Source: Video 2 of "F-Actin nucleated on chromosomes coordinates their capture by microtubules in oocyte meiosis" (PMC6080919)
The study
The authors film live oocytes of the starfish Patiria miniata during entry into meiosis, induced with 1-methyladenine, to study how actin filaments (F-actin) and microtubules each contribute to gathering chromosomes from the large nucleus (about 70 µm across).

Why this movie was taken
It is part of setting up a protocol for perturbing F-actin acutely after nuclear envelope breakdown (NEBD). The drug is added only then because NEBD itself needs F-actin. Left panel ("DMSO"): control oocyte given solvent. Right panel ("Lat B"): oocyte given Latrunculin B, an actin-depolymerising drug (protocol concentration 7 µM), added on the microscope immediately after NEBD. Cyan: H2B-3mEGFP, labelling chromosomes. Gray: 3mCherry-UtrCH (utrophin actin-binding domain), labelling F-actin. Images appear to be maximum-intensity projections of 3D confocal stacks through the nuclear region, as in the matching figure. No clock or scale bar is visible in the frames supplied; the frame interval is not stated.

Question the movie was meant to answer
How do F-actin structures and chromosome positions change over time after NEBD in the control and in the Latrunculin B-treated oocyte?

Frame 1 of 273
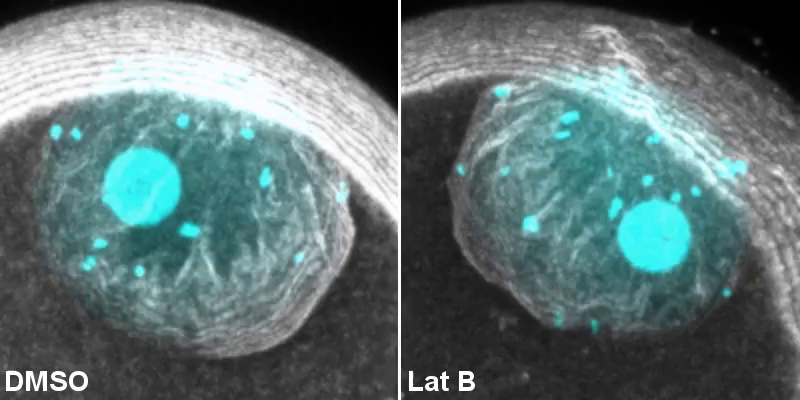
Each starfish oocyte is entering meiosis with its large nucleus lying against the cortex at what is presumably the animal pole, where the small meiotic spindle will form. Other work in these oocytes shows that centrosomal microtubules reach only about half of this nuclear volume, so a contractile F-actin network first carries distant chromosomes within microtubule range. A transient F-actin shell also helps to break the nuclear envelope, which is why Latrunculin B, which sequesters actin monomers, has to wait until after NEBD.

Both oocytes appear to be at or just after NEBD. UtrCH reports filaments and bundles throughout the nuclear region and along its buckled, angular edge, while H2B in the nucleoplasm still marks out that region. The condensed chromosomes are compact bodies scattered widely, many near the periphery, so gathering has barely begun. The large H2B-rich sphere is the nucleolus, still intact, which probably holds excess histone and is not a chromosome mass.

The treated oocyte still has abundant nuclear F-actin, so the drug has not yet visibly cleared it. Its cortical F-actin is dimmer than the control's, but this could be early drug action or simply different probe expression. The test is whether chromosomes still converge once the filaments are lost.

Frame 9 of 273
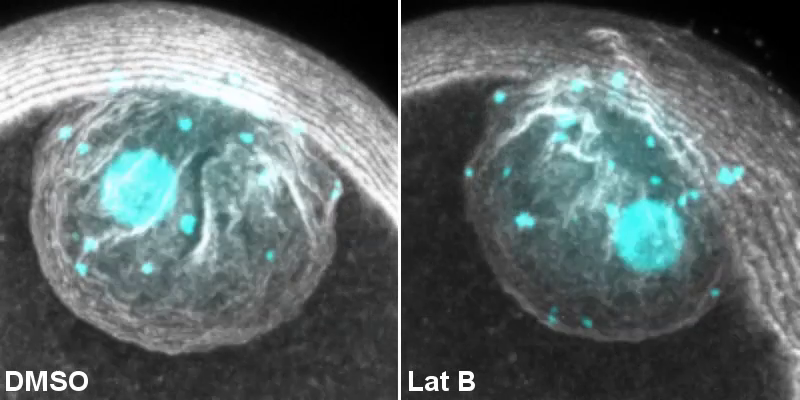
In the control, F-actin is reorganising into the network that will carry chromosomes. Filaments extend from the deep side into the formerly F-actin-poor interior, while slender strands coalesce into thicker cables. UtrCH also brightens around one chromosome near the cortex, possibly through local actin nucleation, although overlapping bundles could look similar. Transport is only starting: one deep chromosome moves clearly inward, but most shift little.

Latrunculin B now appears to be acting. The treated oocyte loses UtrCH-labelled filaments first from the deep half of the nuclear region, leaving a thin rim. The surviving F-actin gathers into kinked, bright bundles toward the cortex, so the drug has not simply dimmed everything; residual contraction of a shrinking network probably concentrates it. The deepest chromosomes stay near the rim.

Both nuclear regions round up, their nucleoplasmic H2B haze fades and their nucleoli become ragged. Nuclear contents are therefore still mixing and disassembling after NEBD despite the drug.

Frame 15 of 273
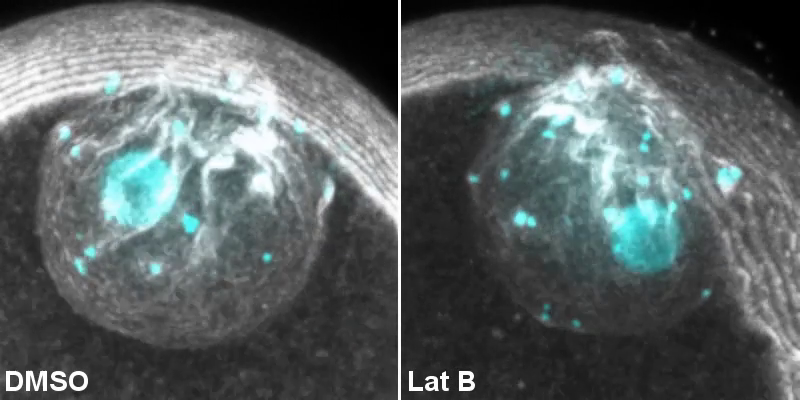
In the control, the chromosomes nearest the cortex are becoming encased in dense F-actin. UtrCH intensifies steadily around at least two of them on the side away from the nucleolus, nearly hiding their H2B. This strengthens the case for local nucleation, and Arp2/3-dependent actin patches are known around chromosomes in starfish oocytes. Bundle collapse may contribute, because the neighbouring cable thickens at its cortical end while its deep end frays. The deep rim thins and draws in slightly, but the deep chromosomes shift only a little, so net gathering is still small.

In the treated oocyte, the deep rim is almost gone. The remaining F-actin condenses into a tangled band from the cortex to the nucleolus, so filament loss is still incomplete. The deepest chromosomes stay scattered near the former rim, with only small shifts, so their transport cannot yet be told apart from the control's.

Both nucleoli are losing H2B: the control's hollows from its centre, while the treated one dims throughout, so nucleolar disassembly continues under the drug.

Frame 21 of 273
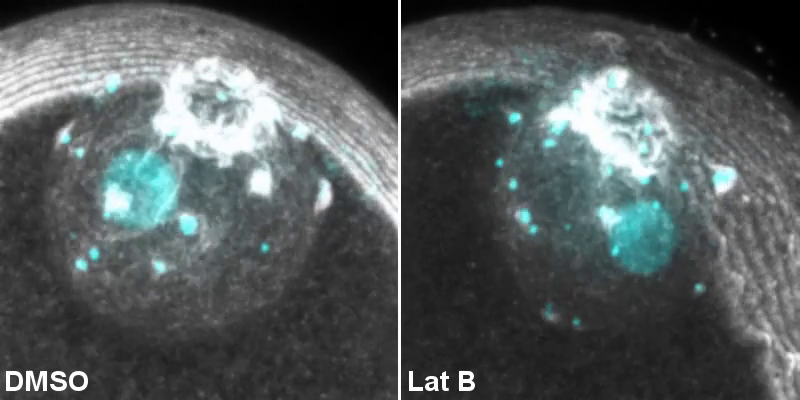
In both oocytes the nuclear F-actin now collapses into one dense mass beside the cortex. In the control, cables merge over several frames into a ring-like mass around a darker core holding a chromosome; the core may be space occupied by a centrosomal aster, but microtubules are unlabelled. In the treated oocyte, the tangled band compacts similarly and retracts from the nucleolus. Remaining filaments therefore still contract or coalesce after the drug, although new assembly cannot be excluded.

UtrCH patches sharpen around several separate chromosomes in the control as the surrounding network fades, favouring local nucleation over bundle overlap. Smaller patches persist in the treated oocyte, so drug action still looks incomplete.

The control also loses most deep filaments and rim signal, so deep clearance, which I attributed to Latrunculin B, is drug-related at most in its earlier timing.

Deep chromosomes barely move in either oocyte. A peripheral one in the treated oocyte shifts inward, so transport does not yet separate the two.

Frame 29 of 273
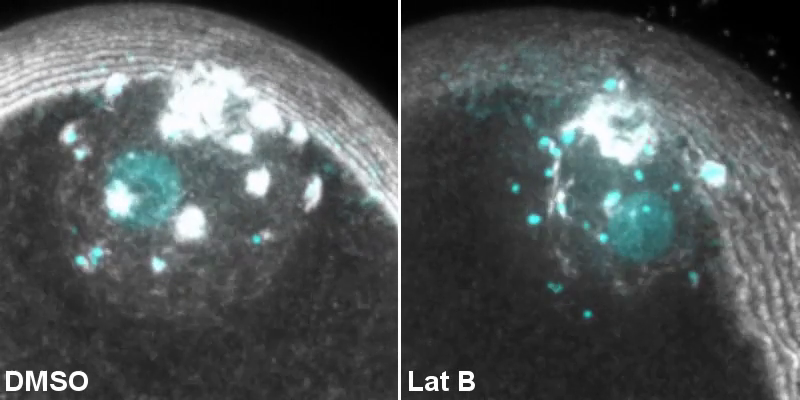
Latrunculin B's effect now shows clearly at the cortex and at the chromosomes. In the treated oocyte, cortical F-actin on one flank loses about a third of its UtrCH while the control's cortex barely changes. In the control, UtrCH patches enlarge around many chromosomes, and the one beside the nucleolus goes from mostly bare to almost hidden; in the treated oocyte most chromosomes are bare, and patches beside the nucleolus and near the cortex lose UtrCH relative to H2B. F-actin that needs continual assembly would fail this way once monomers are sequestered.

Older filaments still contract. Along one side of the treated nuclear region, faint rim F-actin gathers into a kinked strand that sweeps inward, fastest in the last few frames. In two neighbouring pairs, one chromosome travels with the strand while its partner is left outside, as expected if transport needs trapping in a network that is now patchy. The deepest treated chromosomes also shift inward, at least as far as the control's and mostly farther. In other work, latrunculin A speeds this contraction, as expected if filament disassembly drives it (PMC5788506).

The control's cortical F-actin ring fills in and breaks into clumps; the treated cortical mass simply shrinks.

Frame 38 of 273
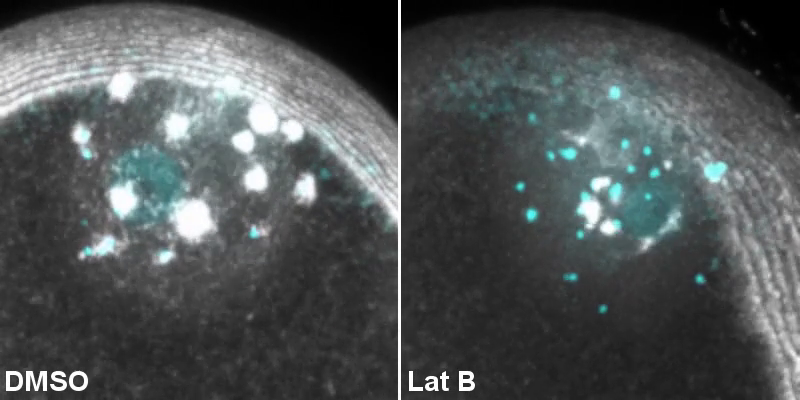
Both oocytes now dismantle the F-actin mass beside the cortex. UtrCH there fades within a few frames, leaving a wispy remnant in the control and a haze in the treated oocyte, and unmasking chromosomes. Since the control does this too, this clearance is probably normal turnover. The control's chromosome patches stay bright as the mass dissolves, and the deep pair acquires UtrCH, so the patches appear to be regulated separately from the larger network.

In the treated oocyte, the inward-sweeping strand breaks up and compacts into bright clumps beside the nucleolus, probably by contraction of residual filaments without enough assembly to keep them connected. Faint deep filaments likewise gather into a strand that closes on the nucleolus, which shifts toward the cortex, perhaps pushed by it. Several outer chromosomes remain behind, mostly bare, as expected if they lost their link to the network.

Control deep and lateral chromosomes edge inward, but some treated ones do too, so the gathering difference remains small.

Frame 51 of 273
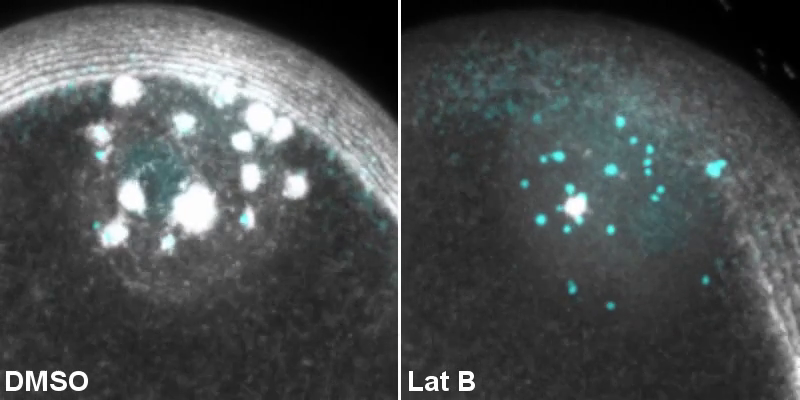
The control's deep chromosomes now move steadily inward, while those in the treated oocyte stay stranded. Control lateral and deep chromosomes converge together, with a sparse UtrCH meshwork still between them and along the deep boundary. That coordinated motion fits transport by a contracting network. UtrCH patches also enlarge around the deep pair and beside the nucleolus, so actin assembly there continues.

Latrunculin B has removed nearly all visible nuclear F-actin, and cortical F-actin is now also fading on the flank that had kept it. The strand along the nucleolus breaks up and vanishes while the clumps beside it merge into one aggregate with a few chromosomes around its edge, probably tightly bundled or slow-turning filaments. The deepest chromosomes gain little ground toward the cortex, and one deep pair slips back deeper, as if the contracting network had let go of it.

Bare chromosomes nearer the cortex remain mobile: one travels inward, fastest in the last few frames, and another leaves the aggregate's vicinity toward the cortex. With almost no F-actin around them, microtubule capture is a likely cause, but microtubules are unlabelled.

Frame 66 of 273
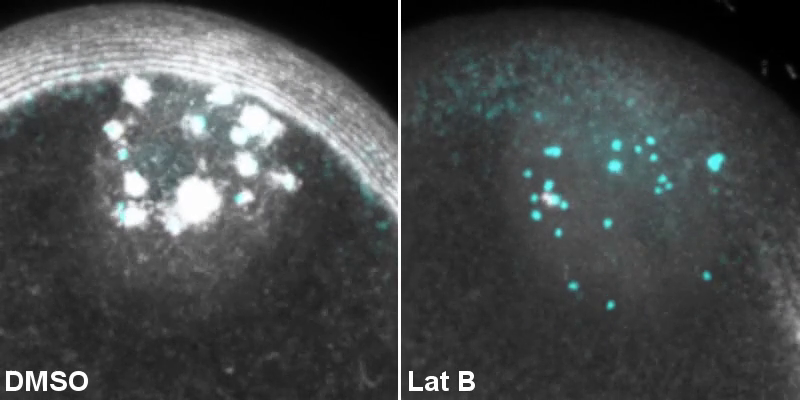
The control's network is now gathering chromosomes from several directions, while the deepest treated chromosomes remain almost stationary. Control lateral and deep chromosomes move steadily inward, and the deep boundary of the UtrCH meshwork draws up behind them, as expected for a contracting network. The deepest single chromosome reaches the large patch beside the nucleolus. Several patches fray or shrink, partly re-exposing H2B, so their assembly may be starting to lose to disassembly.

In the treated oocyte, F-actin is now almost gone everywhere: the last cortical UtrCH on the remaining flank drops by about a third, while the control's cortex keeps its signal. The last nuclear aggregate also shrinks and fades, so it was slow to turn over rather than drug-resistant. Chromosomes around it shift with it toward one side of the nuclear region, so some remain linked or share its flow. Near the cortex, a bare chromosome moves deeper toward neighbours, quickly at first and then slowing. Microtubule transport toward an aster is plausible, and could explain why the three deepest chromosomes, probably beyond reach, stay put.

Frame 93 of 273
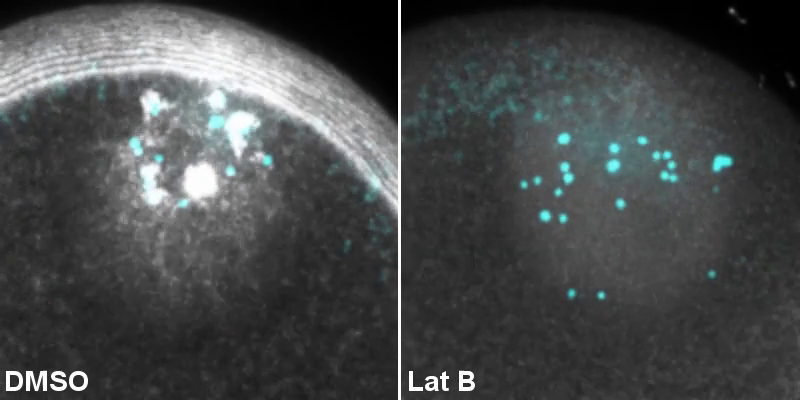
The control's chromosomes are shedding their F-actin patches, confirming that disassembly has overtaken assembly. UtrCH thins unevenly: the deepest chromosome is largely bare about a third of the way through the interval and lateral ones follow, while the large patch beside the nucleolus and several near the cortex shrink but persist. As they fade, some patches lie on the inward side of their chromosome. One chromosome emerges from a lateral patch and moves ahead of its neighbours toward the interior. Patches may shield chromosomes from microtubules until they disassemble, but capture cannot be seen here. Lateral and deep chromosomes keep converging, with a diffuse UtrCH meshwork behind them.

Latrunculin B has now eliminated the last nuclear aggregate. The chromosomes around it spread into a looser group rather than gathering, so residual F-actin probably held them together. A midway chromosome drifts cortexward and a small group nearer the cortex tightens, perhaps through microtubules. The three deepest make almost no progress toward it, strengthening the case that they need F-actin transport.

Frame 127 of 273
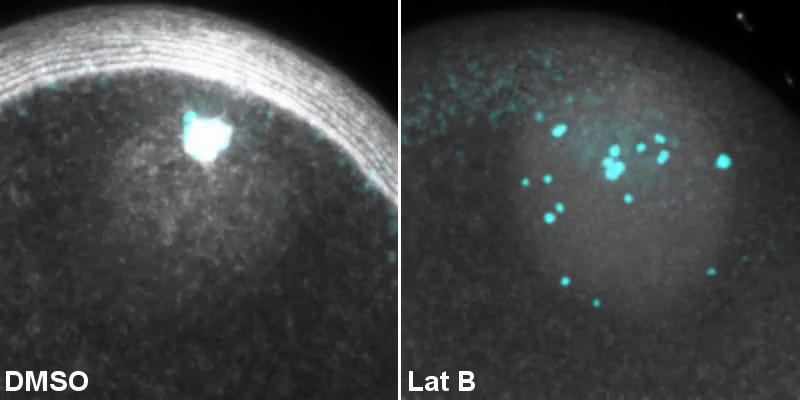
The control completes its gathering: chromosomes that were spread across the region converge into one compact mass just beneath the cortex. The large UtrCH patch beside the former nucleolus moves cortexward and merges with the patches there, deep and lateral chromosomes follow, and two bare chromosomes on the lateral cortical side join last. Bare chromosomes completing the journey fits microtubule capture, probably toward the forming spindle, although asters are unlabelled. The patches keep dimming until about frame 108, then UtrCH brightens again as they merge and covers chromosomes that had been bare. Compaction of leftover F-actin probably explains this, since the total UtrCH in the area still falls, but some renewed assembly is possible. The meshwork behind fades to a haze.

Gathering in the treated oocyte is only partial. Several lateral chromosomes travel rapidly into a central cluster in the first half of the interval, with no F-actin visible, strong though indirect evidence for microtubule transport. That movement then largely stops. Other lateral chromosomes remain apart, and the three deepest are still stranded with only small, uncoordinated shifts, as expected if they lie beyond microtubule reach.

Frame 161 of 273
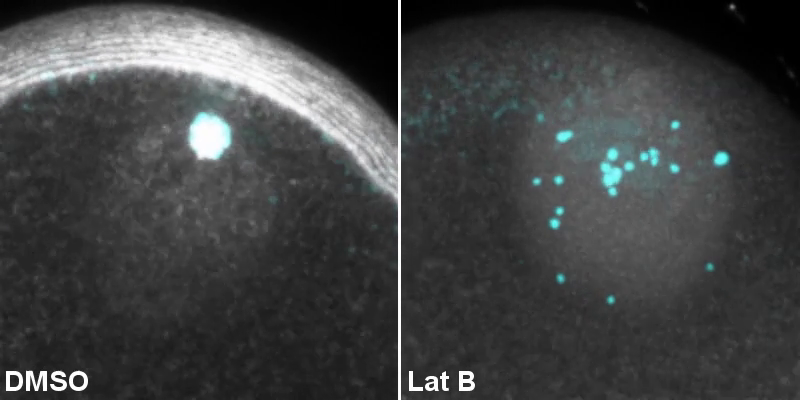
The control holds its gathered chromosomes at the cortex and packs them more tightly. The projecting chromosome is absorbed early in the interval, then the angular mass becomes a rounded, scalloped cluster at nearly constant depth. This probably reflects collection on the forming spindle, but no bipolar spindle or metaphase plate can be identified. UtrCH still overlaps most of the cluster, while the meshwork on its deep side gradually fades, as expected once its transport work is done.

The treated oocyte makes only local, partly opposing rearrangements. One chromosome slides slowly to the deep side of the central cluster, so gathering continues weakly. Beside it a small group splits: some chromosomes move toward the cluster, one toward the cortex and another deeper. Competing microtubule attachments could do this, although they are unlabelled. The three deepest stay stranded, one merely drifting sideways along the former nuclear boundary. Waiting longer therefore does not compensate for lost F-actin transport here.

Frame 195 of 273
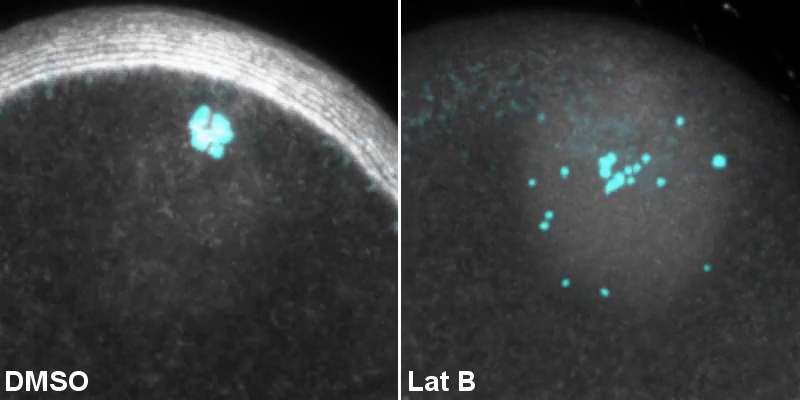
The control chromosomes shed their remaining F-actin after gathering. UtrCH overlap stays strong at first, then falls in the second half of the interval, lingering longest at the cluster's centre. The cluster opens into H2B-rich lobes separated by dark clefts, without moving away from the cortex. Loss of F-actin filling the gaps could unmask these clefts, and microtubules may also be rearranging the chromosomes for spindle assembly. The lobes do not establish anaphase.

In the treated oocyte, a chromosome pair on the lateral cortical side holds its place for about ten frames, then draws into one body and travels straight to the near side of the central cluster, joining it within about six frames. So fast and direct a run, with no visible F-actin, was probably transport along captured microtubules; late capture can therefore still add chromosomes long after the first burst. Chromosomes on the opposite side also draw closer and the cluster rearranges, but a lateral pair drifts outward. The three deepest make only small shifts, so late capture still does not rescue them.

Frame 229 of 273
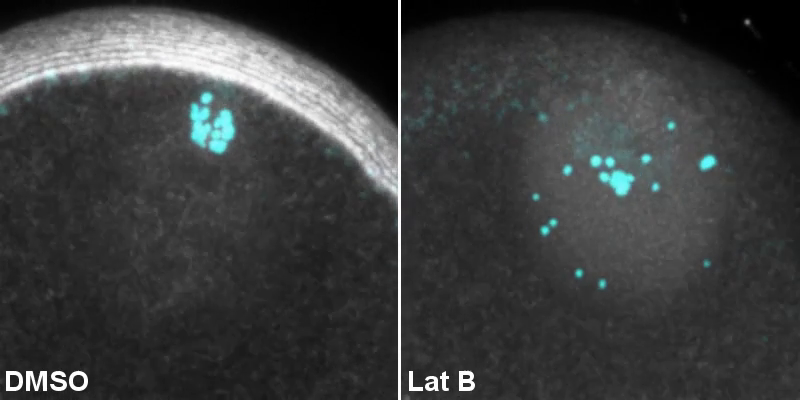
The control chromosomes are now almost free of F-actin and reorganise in place, probably on the forming spindle. Residual UtrCH overlap fades early in the interval, and the packed lobes resolve into distinct H2B bodies around a widening, chromosome-poor core. One body separates toward the cortex, then holds its new position. Microtubules occupying the core could arrange chromosomes around them, as in a prometaphase ring, but they are unlabelled. The two apparent columns in projection do not establish anaphase.

In the treated oocyte, small neighbours join the deep side of the central cluster, which compacts, while two bodies on its cortical side move apart, so local capture and rearrangement continue without visible F-actin. The large lateral body elongates into two lobes and edges inward, so it probably holds several chromosomes. Many outer chromosomes creep inward, including one of the deepest; slow shrinkage of the nuclear region could contribute. The deepest three nevertheless remain far from the cluster, so this drift does not replace F-actin transport.

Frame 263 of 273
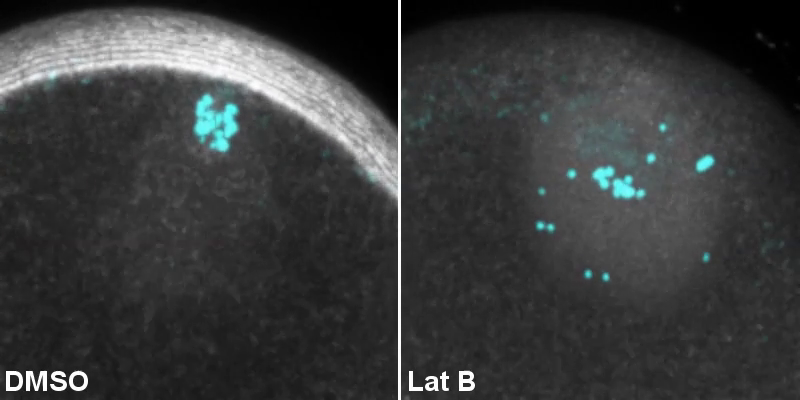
The control's gathered chromosomes draw together just beneath the cortex, probably as microtubules align them on the forming spindle. The body that had separated toward the cortex rejoins its neighbours by mid-interval, and small H2B bodies then appear in the core and bridge it. The two apparent columns were therefore not separating, which further argues against anaphase. With almost no UtrCH left around the chromosomes, F-actin is unlikely to drive this compaction, but spindle and metaphase plate remain unidentifiable without a microtubule marker.

In the treated oocyte, local capture continues: a nearby lateral chromosome creeps inward and joins the central cluster late on, while the two cortical-side bodies come back together early and merge with its margin. Farther out, the left-behind chromosomes mostly jostle or pivot; the deepest two draw closer together without approaching the cluster, and the third edges only slightly cortexward. Short-range gathering thus survives without visible F-actin, but long-range collection still fails.

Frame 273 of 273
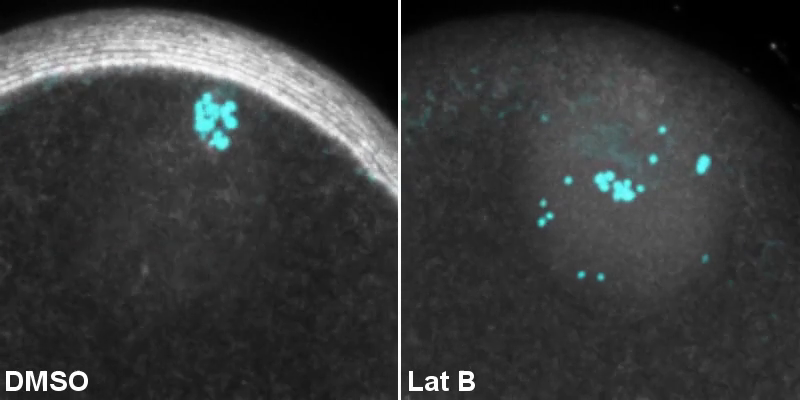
The control still holds its chromosomes in one cluster beneath the cortex, where the spindle is probably forming. Its bodies make only small adjustments, with a gap opening between the deepest lobe and its neighbours. There is no sustained separation to suggest anaphase, and almost no UtrCH remains around them.

The treated oocyte continues only local rearrangements. Three outer lateral chromosomes draw together in the first few frames, then hold that spacing without approaching the central cluster. Local microtubules or cytoplasmic flow could cause this. The large lateral body pivots, while two of the deepest chromosomes drift sideways together and the third barely moves.

The movie thus ends with complete gathering in the control but stranded chromosomes after Latrunculin B. This supports F-actin collecting distant chromosomes and microtubules probably taking over nearer the cortex, although microtubules are unlabelled and only one oocyte per condition is shown.

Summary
After NEBD, the starfish oocyte must collect scattered chromosomes beneath the cortex, where the small spindle forms. Other work assigns long-range transport to a contractile F-actin network and shorter-range capture to microtubules, which are unlabelled here. No clock is shown, so times are frame numbers.

Both oocytes start with abundant nuclear F-actin (frame 1). By frames 21–29 it has collapsed into a mass near the cortex, which then clears in both. In the control, F-actin patches grow around chromosomes and a sparse meshwork remains. Chromosomes move steadily inward from about frame 38, patches thin unevenly from 66 to about 108, then brighten again as they merge, and gathering is complete by 127. Patch F-actin is nearly gone by 229. The cluster stays beneath the cortex and creeps slightly closer to it by the end.

Under Latrunculin B, residual filaments contract and carry some chromosomes, briefly including the deepest (21–38). Cortical F-actin, which the control keeps, disappears from one flank by about 38 and from the other by about 75. Little nuclear F-actin remains by 51–66, and none is visible by 93. A central cluster forms mostly by 127, with a late fast capture at 171–177, but outer chromosomes stay stranded through 273.

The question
In the control, F-actin passes from network to cortical mass, chromosome patches and meshwork (frames 1–66), while all visible chromosomes converge into one subcortical cluster (present by 127; seen at 195). With Latrunculin B, F-actin is lost gradually: contracting remnants persist at 29, a trace at 66. Gathering is then partial; from 66 to 273 the deepest chromosomes only creep inward, by roughly a tenth of the nuclear width or less.

The movie answers the descriptive question clearly for these two oocytes, and another pair in the same study (Video 3) ends the same way. It answers the mechanism only partly: one oocyte is shown per condition, time is uncalibrated, early residual F-actin moved some chromosomes, and microtubule capture is inferred. Projection also hides movement in depth.

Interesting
1. Control chromosomes acquire F-actin patches that outlast the cortical mass and later disassemble. Patches might delay microtubule capture until transport is done. Their presence is fairly certain, their function a guess. Test: inhibit Arp2/3 after NEBD while imaging microtubules and kinetochores.

2. A smooth, round zone of diffuse UtrCH still marks the former nuclear region in the treated oocyte at 195 and 273, shrinking only slowly, while the control's is fading at 195 and barely visible at 273. F-actin may help cytoplasmic organelles re-enter, or the zone may merely reveal unbound probe. The difference is clear, its cause uncertain. Test: image yolk or endoplasmic reticulum and an inert fluorescent dextran with and without the drug.

3. As residual F-actin contracted under Latrunculin B (21–38), one chromosome of each of two neighbouring pairs travelled while its partner stayed, and from 21 to 29 the deepest chromosomes moved at least as far as the control's. Other work finds chromosomes sterically trapped in a network whose contraction speeds up when latrunculin A promotes disassembly (PMC5788506), which fits. I am moderately sure, since projection could mislead. Test: track inert beads beside chromosomes in 3D, varying bead size and drug dose.

